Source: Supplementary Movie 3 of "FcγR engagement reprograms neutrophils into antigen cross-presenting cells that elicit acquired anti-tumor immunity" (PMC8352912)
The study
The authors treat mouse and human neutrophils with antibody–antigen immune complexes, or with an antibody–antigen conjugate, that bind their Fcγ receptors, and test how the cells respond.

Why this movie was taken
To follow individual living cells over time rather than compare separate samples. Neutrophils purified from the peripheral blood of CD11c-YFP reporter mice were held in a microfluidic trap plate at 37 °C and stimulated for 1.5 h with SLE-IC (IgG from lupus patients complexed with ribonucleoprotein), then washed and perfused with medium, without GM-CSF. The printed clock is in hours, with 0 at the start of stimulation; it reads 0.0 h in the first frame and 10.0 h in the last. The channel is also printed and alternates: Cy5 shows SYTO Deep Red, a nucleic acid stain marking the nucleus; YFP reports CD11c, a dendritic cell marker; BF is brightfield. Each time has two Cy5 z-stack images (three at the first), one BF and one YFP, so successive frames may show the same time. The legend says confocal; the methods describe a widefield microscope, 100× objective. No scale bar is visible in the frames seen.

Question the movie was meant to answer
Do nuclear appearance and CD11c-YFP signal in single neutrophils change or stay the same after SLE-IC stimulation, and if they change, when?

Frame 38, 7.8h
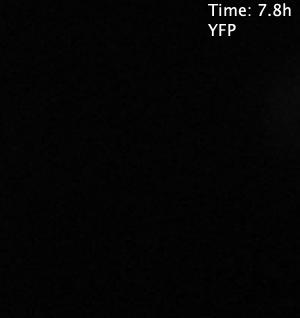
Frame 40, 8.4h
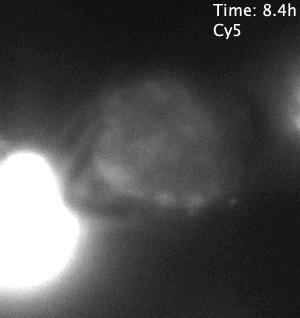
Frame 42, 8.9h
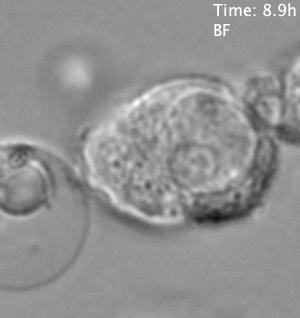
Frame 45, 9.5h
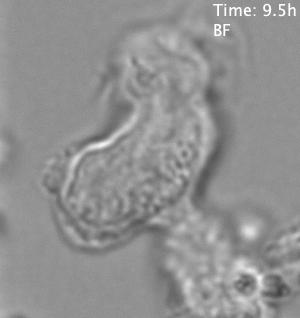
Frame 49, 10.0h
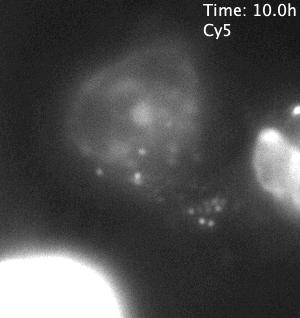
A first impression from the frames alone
New SYTO-positive cytoplasmic puncta appear shortly before the CD11c reporter. Seen: one dot at the cell margin at 8.4 h, several discrete dots in the granular end at 8.9 h, and dots near the granular side at 9.5 and 10.0 h; earlier SYTO planes show no comparable cytoplasmic dots. YFP is still undetectable through 9.5 h. Established: SYTO dyes can bind RNA as well as DNA, and ribonucleoprotein complexes can carry RNA to endosomes. Inference: the dots may be endosomes concentrating complex-derived RNA, mitochondrial nucleoids, dye in acidic organelles, or nuclear fragments. Their appearance about 7 h after the scheduled wash makes simple fresh uptake less obvious and suggests concentration or maturation of a compartment. Focal plane and the dimming nucleus could make pre-existing dots visible only late.

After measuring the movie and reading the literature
Converting neutrophils gain nucleic-acid-dye dots outside the nucleus
In one neutrophil followed as it turned dendritic-cell-like, bright dots of a nucleic-acid dye appeared outside the nucleus at about 9 hours and were seen in most later images, and all seven converted cells in a second movie had them, but what they contain is untested.

The tests that would say what these dots are (organelle markers, nucleases, labelled complexes, an unstimulated SYTO control at matched times) cannot be run on these movies. What follows is about their presence and timing.

In the one neutrophil followed, sharp SYTO dots are essentially absent from the planes shown up to 7.8 h. One weak dot is scored at 8.4 h, four at 8.9 h, eight at 9.5 and 10.0 h, and most later planes to 23.9 h have some. Three early planes gave one hit each, which I read as nuclear detail, a neighbour and a bright patch; the 7.3 h one is uncertain. Dots as bright as the two strongest at 8.9 h would have been found early: 94-100% of inserted test dots were recovered. Dots of amplitude 25 were recovered only 33-88% of the time, so dim dots may have been there sooner.

The dots recur. In Movie 1 at day 2, 7 of 7 marked converted cells have 7-39 dots outside the nucleus, with drawn arrows masked out. Four are YFP-low, but the two YFP-brightest have the most dots, so I do not claim independence from CD11c. Specificity to converted cells is not established: compact cells show almost none, yet their glare hides most test dots, and the day-0 comparison is only partly sensitive. Supplementary Figures 2 and 3 and Figure 1f-g show dots as well, without comment in the passages I read.

Two parts of the first reader's interpretation weaken. The dots lead visible YFP by about 1.5 h here, but in the other two tracked cells YFP is visible first: 1 of 3. And the wash gives no argument about uptake, because SYTO Deep Red was perfused throughout and dying neighbours touched the cell.

The best explanation, inferred at about 50%, is a growing endolysosomal compartment that gathers dye or nucleic acid, in line with the paper's endocytosis and antigen-processing signature. Mitochondrial nucleoids are the main rival, as a related dye labels them in live cells. Complex-derived RNA has no specific support.

The printed clock may differ from Supplementary Figure 3b by about 2 h.

This is a real feature left unremarked, visible in published figures and of a known general kind. Lysosome and mitochondria markers with RNase and DNase, and GM-CSF-only cells as control, would settle it.

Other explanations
1. Mitochondrial nucleoids, 20%. For: SYBR Gold, a cationic nucleic-acid dye, labels nucleoids in live cells depending on membrane potential. Against: tens of discrete dots, no tubular pattern seen. SYTO Deep Red itself untested.
2. Visibility only (thinner cell, less nuclear glare, focus, display gain), 15%. For: dim early dots recovered only 33-88%; compact day-2 and day-0 controls insensitive. Against: bright dots recovered 94-100% in early planes; multi-plane panels at 4-9 h in Supplementary Fig. 3 show no clear dots.
3. Nuclear fragments or cytoplasmic RNA granules, 8%. For: the nucleus remodels at the same time. Against fragments: cell stays alive, YFP rises, no budding seen.
4. RNA from the SLE complexes concentrated in endosomes, 7%. For: complexes contain RNP; conversion is blocked with endocytosis inhibitors. Against: no dots seen in the 1.5 h loading; dye always present. MyD88/TRIF-null cells still convert, so TLR sensing is dispensable; this does not test whether RNA is there.
5. Dots as a step before CD11c (a claim about order, judged separately): seen in 1 of 3 tracked cells. In 2 of 3 YFP is visible before any clear dots (9.3 h YFP, dots by 17.5 h; 6.8 h YFP, discrete dots by 17.4 h). Sparse times and small panels, but the count is against it as a rule; about 10%.

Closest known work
PMC8352912 (source, opened): its images contain the dots; not described, counted or timed in the passages read.
PMC6143240 (opened, passages): nearest outside paper. Same: nucleic-acid dye gives cytoplasmic dots in live cells, there mitochondrial nucleoids. Differs: SYBR Gold, HeLa/A549, no differentiation. Left as new: the timing and recurrence of SYTO dots in neutrophils converting to nAPCs, not the fact that such dyes make dots.
Abstracts only: PMC4463621 (PicoGreen nucleoids lost in rho-zero cells), PMC12319223 and PMC11758922 (nucleic acid build-up in macrophage lysosomes), PMC11703909 (RNP complexes activate neutrophils through TLR8), PMC5983859 (neutrophil-DC hybrids). None reports these dots in its abstract.
Caielli 2016 on neutrophil nucleoids in lupus could not be opened; a lead only.

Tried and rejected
Measurements that went against my reading:
- Compact unconverted cells, 0, 0, 0, 0, 0, 2 extranuclear dots, looked like a clean negative; but amplitude-40 test dots beside them are recovered only 1-21%, so it does not count.
- Day-0 comparison: 0.50, 0.96 or 4.41 per 1e5 px by nuclear threshold, against 12.1, 14.7, 12.9 at day 2; recovery at day 0 is 26, 41, 71% for amplitudes 25, 40, 70. Gain between days unknown.
- First counts in Movie 1 (8-43 per cell at cut 15; 17.5 per 1e5 px) included nuclear chromatin and possibly drawn arrows; replaced by a check.
- Dots tend to be more numerous in YFP-bright cells (not significant, n=7), so independence from CD11c was dropped.
- Order before CD11c fails in 2 of 3 tracked cells.
- The wash argument fails: dye was perfused throughout.
- A looser spot cut counts nuclear detail early. Bulge as a second cell not favoured: no nucleus, joined to the cell.

